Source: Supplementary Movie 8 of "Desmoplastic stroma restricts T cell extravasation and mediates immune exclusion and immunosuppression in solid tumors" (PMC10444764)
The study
The authors give mice bearing pancreatic tumours T cells engineered against fibroblast activation protein (FAP), an enzyme on a subset of tumour-associated fibroblasts, and compare them with T cells targeting the tumour antigen mesothelin or carrying an empty vector.

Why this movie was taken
It belongs to the imaging of early times after FAP-CAR T cell injection (6, 12 and 18 h; which one is not stated here). 4662 mouse pancreatic tumour cells carrying mCerulean were grown under the skin of C57BL/6 mice; treated tumours were cut into 500 µm live slices and filmed by two-photon microscopy. FAP-CAR T cells express EGFP (green). In these experiments stromal cells were labelled with anti-CD90.2 and vessels with anti-CD31. The movie has no colour key: blue/cyan is probably mCerulean tumour cells and red probably CD90.2 stromal cells, but this is unconfirmed. Single panel, z-stack rendering; 18 frames, clock from 0 to about 2 h 10 min. Scale bar 30 µm.

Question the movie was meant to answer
Where are the FAP-CAR T cells relative to the other labelled cells, and how do they behave over about two hours?

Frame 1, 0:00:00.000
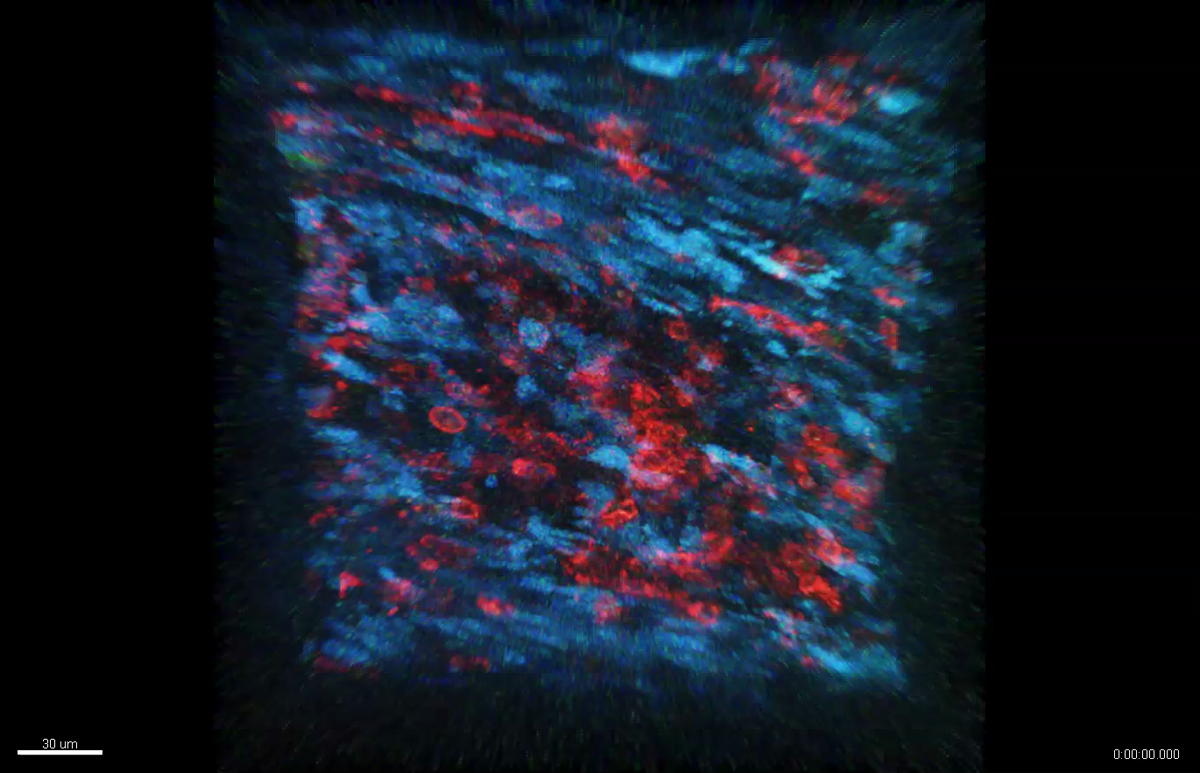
This is a slice of living desmoplastic pancreatic tumour, in which malignant cells share space with fibroblasts, vessels and matrix. Tumour-associated fibroblasts normally build and remodel that matrix, and in such tumours dense stroma is known to hinder T cell entry. FAP-CAR T cells should recognise FAP on some fibroblasts, stop on contact and kill by releasing perforin and granzymes. The movie asks whether they reach the stroma, and whether they crawl or stay engaged there.

At the start the tissue is still densely organised. Elongated, probably mCerulean-positive tumour cells lie in parallel strands, an alignment that probably reflects the surrounding matrix; collagen second-harmonic signal could contribute to the finest streaks. Between them, probable CD90.2-positive cells form spindles along the strands and a looser central network, so tumour and stroma are interleaved within a cell diameter or two. Some labelled cells are instead rounded, with membrane rings roughly 10 µm across. Because mouse T cells also carry CD90.2, these could be lymphocytes as well as rounded stromal cells.

FAP-CAR T cells are nearly absent: one faint EGFP patch lies at the edge of the volume and a fainter one at the far end of a CD90.2-positive spindle between tumour strands, with no clear EGFP-positive cell in the looser central stroma. One frame cannot show motility, engagement or killing.

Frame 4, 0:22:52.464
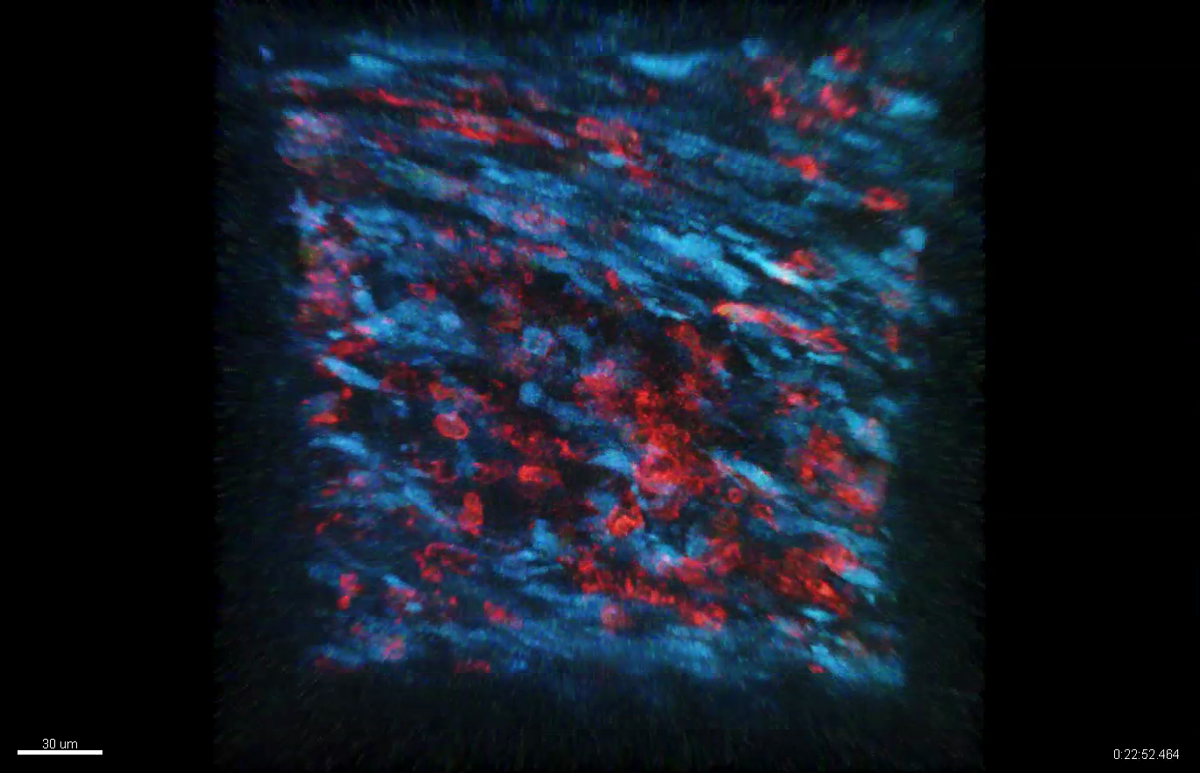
FAP-CAR T cells are patrolling the strands, and they travel both ways along the same axis. An EGFP patch sits at one end of a CD90.2-positive spindle at about 8 minutes, partway along it by 15, and near the opposite end now. If this is one cell, it covered about 38 µm in 15 minutes, roughly 2.5 µm/min, which suggests actin-driven amoeboid crawling rather than firm arrest. The spindle could be a fibroblast or a small vessel, and the T cell's own CD90.2 may add to the overlap.

A second, weaker EGFP patch appears between tumour strands by 8 minutes and runs along them in the opposite direction, probably about 35 µm by now at a similar speed. The patch at the volume's edge also seems to move inward along a strand, though its long steps make it less certain. Opposite headings on one axis suggest guidance by tissue alignment rather than a shared attractant. In pancreatic tumours, collagen is known to steer T cells along its fibres and resist off-axis movement (PMC13639077).

The spindle persists after this passage and the tumour strands keep their arrangement, so contact has caused no visible killing. Some rounded CD90.2-positive cells change shape, compatible with motile lymphocytes.

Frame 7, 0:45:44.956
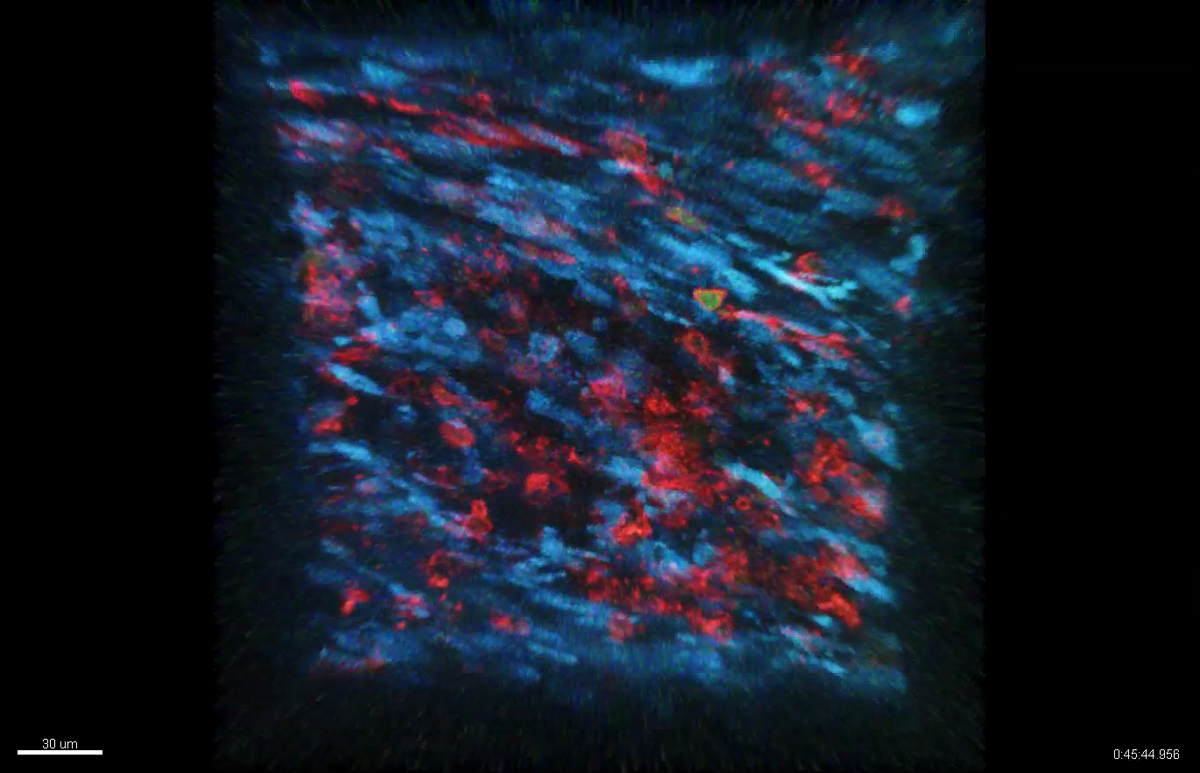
The first FAP-CAR T cell has changed from crawling to pausing. By about 30 minutes it has moved roughly 11 µm to just beyond the spindle's end, and it stays within 2 µm of that place through 45 minutes. It goes from compact to broader and angular, so it is still deforming in place. A pause beside a stromal cell fits CAR engagement, where receptor signalling suppresses migration and stabilises a synapse. However, FAP is not labelled, and tight strands or a passing stall could also hold it; in other tumour slices, dense collagen alone slows T cells (PMC4600956).

A CD90.2 rim now encloses its EGFP core, supporting the idea that T cells themselves carry this label. The spindle end it left looks thinner, probably because the T cell's own membrane had added to it, so this is not evidence of killing.

The second T cell keeps patrolling. It advances probably another 40 µm along the tumour strands, about 1.7 µm/min, and by 45 minutes is a clear, elongated EGFP-positive cell about 30 µm from the first. Its path stays nearly straight, so one cell searches along the strands while the other pauses.

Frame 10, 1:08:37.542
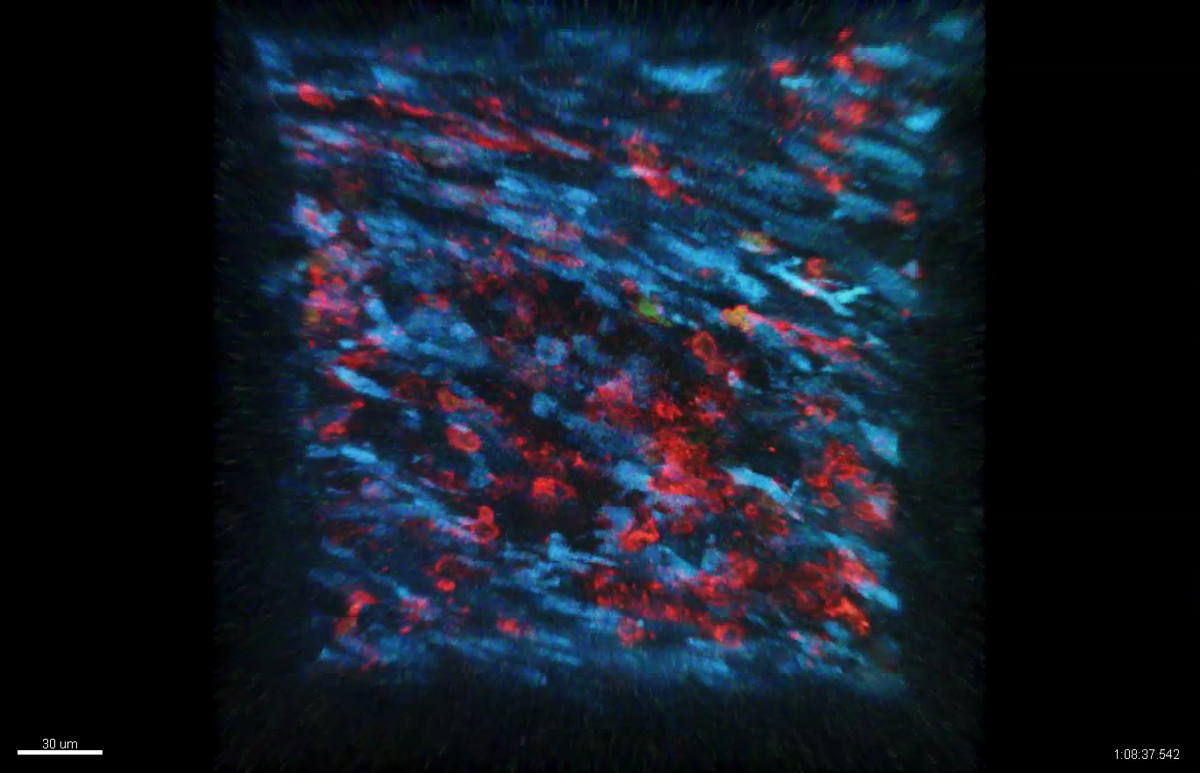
The first FAP-CAR T cell stays beside the same CD90.2-positive spindle and broadens its contact, so a sustained engagement now looks more likely than a passing stall. It rounds up at 53 minutes, is two-lobed against the spindle tip at 61, and by 69 lies irregularly over the tip, having shifted less than a cell diameter. Its EGFP fades relative to CD90.2, perhaps because it has changed depth or overlaps the target. The spindle remains intact, so no killing is visible.

The second T cell advances roughly 24 µm along the tumour strands by 61 minutes, about 1.5 µm/min, then halts near a branched, probable tumour cell. This supports strand-guided patrolling interrupted by pauses.

A third EGFP-positive cell with little CD90.2 rim appears at 61 minutes at the edge of the looser stroma and holds position, extending a short process by 69. It probably entered from another depth, though at this sampling identities could have been exchanged.

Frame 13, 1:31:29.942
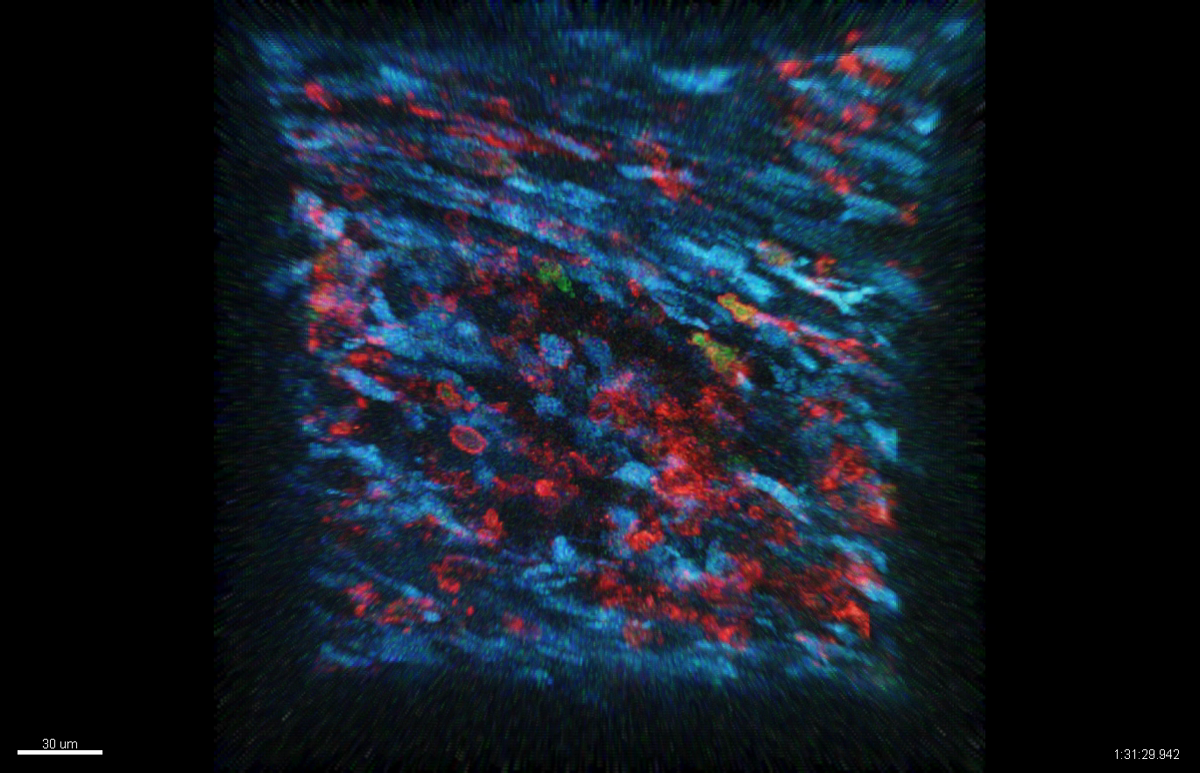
FAP-CAR T cells now show a mix of engagement and search at the margin of the looser stroma. The first T cell has stayed at the tip of the same CD90.2-positive spindle for about an hour. Its EGFP dims, then recovers, which favours a shift in depth or overlap over lasting loss. The spindle remains intact.

The third T cell leaves its resting place and moves about 17 µm in under 8 minutes to a rounded CD90.2-positive cell, then elongates and slows there. The process it extended at 69 minutes pointed this way, and its tail still lies there at 76, so this is probably the same cell. The rounded cell's ring is no longer separable by 84 minutes, but the T cell could be covering or displacing it, so this does not show killing.

A fourth EGFP-positive cell, with little CD90.2 rim, is faint at 76 minutes, becomes clear by 84 and then crosses about 19 µm away from the others to the strand border by 91, at roughly 2.5 µm/min. It is visible together with the third, so from here they are two cells. Looser matrix may permit such freer turns. Meanwhile the second T cell creeps only about 7 µm, still between tumour strands.

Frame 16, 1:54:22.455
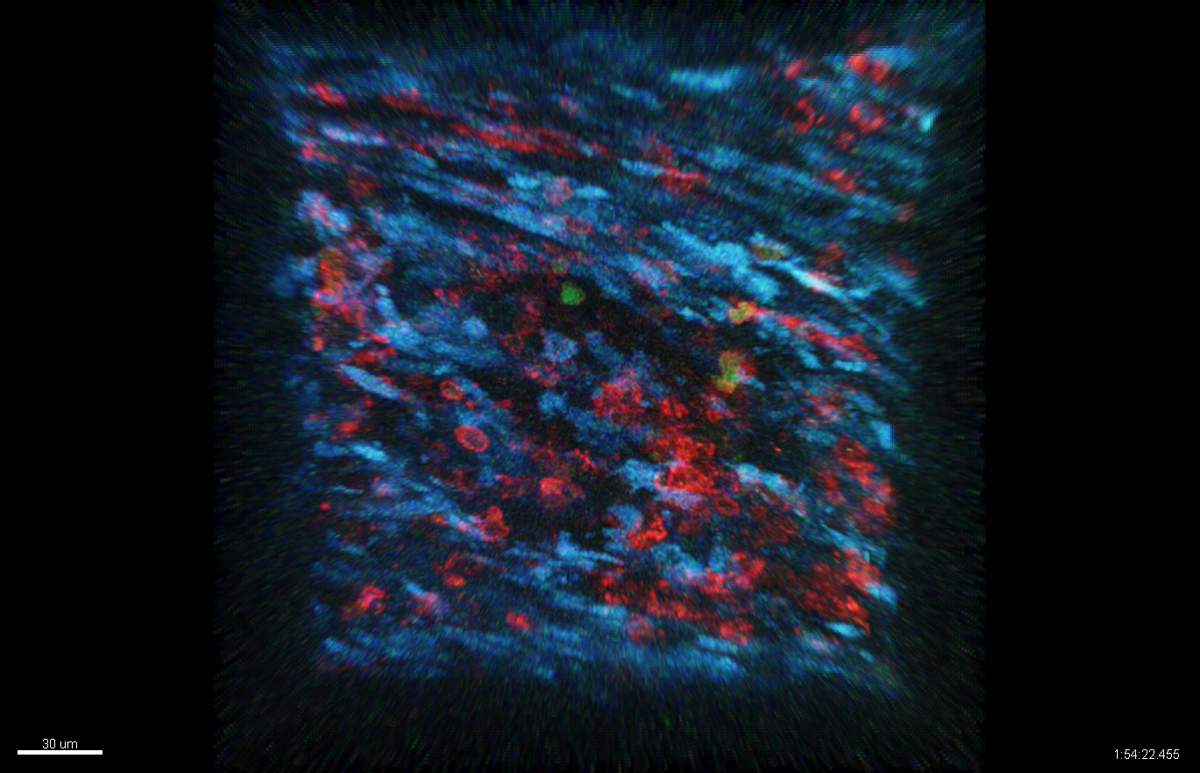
Most FAP-CAR T cells have now shifted from searching to holding position in the stroma. The first T cell, at the tip of its CD90.2-positive spindle for well over an hour, changes from irregular to more compact; the spindle persists. The third T cell, which had reached the rounded CD90.2-positive cell, pulls in its elongated body, moves about 7 µm onward by 99 minutes, and then stays for 15 minutes against CD90.2-positive material. This may be a second stromal engagement, with CAR signalling converting a polarised crawler into an arrested cell.

The rounded cell it met is the one possible target that changes. Its ring had kept its place for over 80 minutes, yet it does not reappear once the T cell moves on, and CD90.2 there falls to the tissue average. CD90.2 beside the T cell's new position is stronger than before the encounter, so the rounded cell may have been pushed or have moved along with it. Killing is possible but not shown.

The fourth T cell, with little CD90.2 rim, behaves differently. It shifts about 8 µm from the strand border into the looser stroma between 99 and 107 minutes, then stops and rounds up with no obvious labelled partner, so its arrest may reflect an unlabelled target, loss of polarity or declining slice health. The second cell remains faint between tumour strands.

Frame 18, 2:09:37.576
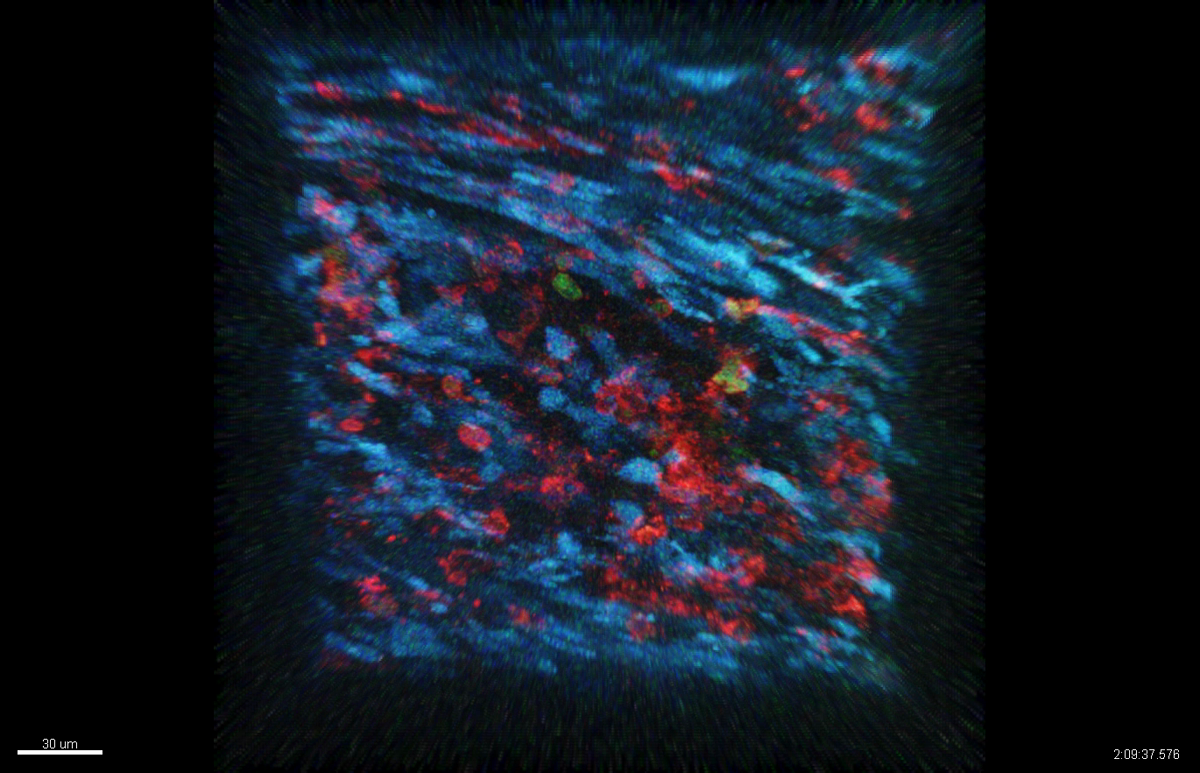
The FAP-CAR T cells end the movie mostly arrested in the stroma. The first T cell still holds the tip of its CD90.2-positive spindle, and the third shifts only 2–3 µm while its two-lobed body gathers into a wedge against CD90.2-positive material. Reshaping without leaving suggests live cells with active actin, perhaps held by CAR engagement.

The fourth T cell, with little CD90.2 rim, elongates into an oval and drifts about 4 µm. Its hold is therefore looser, and its reshaping makes loss of viability less likely. A faint EGFP core inside a small CD90.2 ring lies next to it, clearest near 2 h, and a weak EGFP patch at the strand border may be another T cell. The second T cell fades between the strands, probably as it changes depth.

The rounded CD90.2-positive cell that the third T cell met does not return to its old place, while the spindle and other rings persist. Its fate stays open: displaced, out of the imaged depth, or killed. Over two hours, CAR T cells patrol and then linger beside probable stromal cells, without demonstrable killing.

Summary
In this living pancreatic tumour slice, FAP-CAR T cells crawl through the tissue and are expected to stop and kill when the CAR binds FAP on fibroblasts. Only a few are seen. One probably tracked along a CD90.2-positive spindle between about 8 and 23 minutes at about 2.5 µm/min, paused near its end from about 30 minutes, and settled on its tip from about 61 to 130 minutes while still changing shape. A second ran the opposite way between tumour strands, probably covering nearly 100 µm from 8 to 61 minutes at about 1.8 µm/min, then only crept. A third appeared at the edge of the looser stroma at 61 minutes, moved by 76 to a rounded CD90.2-positive cell, and ended against CD90.2-positive material. A fourth, with little CD90.2, crossed to the strand border by 91 minutes and settled in the looser stroma by 107 with no obvious partner. Faint early patches and the 7.6-minute sampling leave some links uncertain. Distances are corrected for a slow tissue drift of about 11 µm. The spindle and larger stromal structures persist; the rounded cell met by the third T cell is lost from its place, but no killing is demonstrated.

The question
The movie answers this partly. FAP-CAR T cells lie in and beside probable CD90.2-positive stroma, mainly at its border with the tumour strands, and at least one lies between probable tumour cells. The 45-minute frame shows one beside the spindle and one among strands; the 76-minute frame shows the third reaching the rounded cell; the 114- and 129-minute frames show the lasting contacts. Their behaviour is patrolling followed by lingering. The authors title the movie as FAP-CAR T cells interacting with targeted cells, but it does not show that FAP holds them or that targets die: FAP and death are unlabelled, marker identities are unconfirmed and there are few cells. The study's day-7 movies of empty-vector and mesothelin-CAR T cells in stroma also show bright T cells that barely move, so lingering need not require FAP binding, although the day and imaging differ. Nor does two hours without clear killing mean much: in mouse liver, each cytotoxic T cell killed only about 1.2 tumour cells per day (PMC7681101).

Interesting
First, EGFP-positive cells differ in CD90.2: the spindle-associated cell has a clear rim, while the late loose-stroma cell has little. This could reflect T cell state, uneven antibody access or overlap with stroma. The difference is moderately certain, its cause is not. Congenically marked T cells and flow cytometry would test it.

Second, movement between strands is channelled: two cells follow the same axis in opposite directions, one on a nearly straight path, whereas cells at the looser margin turn more. Matrix alignment may therefore set the path without setting the heading, in line with work showing that collagen directs T cells and limits off-axis movement (PMC13639077, PMC4600956). Confidence is moderate for the opposite headings and low for the looser margin. Drift-corrected 3D tracking with collagen imaging, before and after collagenase, would test it.

Third, two CD90.2 rings without visible EGFP had different outcomes. One, with no T cell seen beside it, kept its place for two hours. The other kept its place for over 80 minutes, was met by the third T cell at 76 minutes, and by 99 had gone from its site. It could have been killed, pushed along with the T cell or moved out of depth. The loss from that site is fairly sure, its cause is not. A death reporter, with separate CD3 and PDPN labels and finer z-steps, would distinguish these.

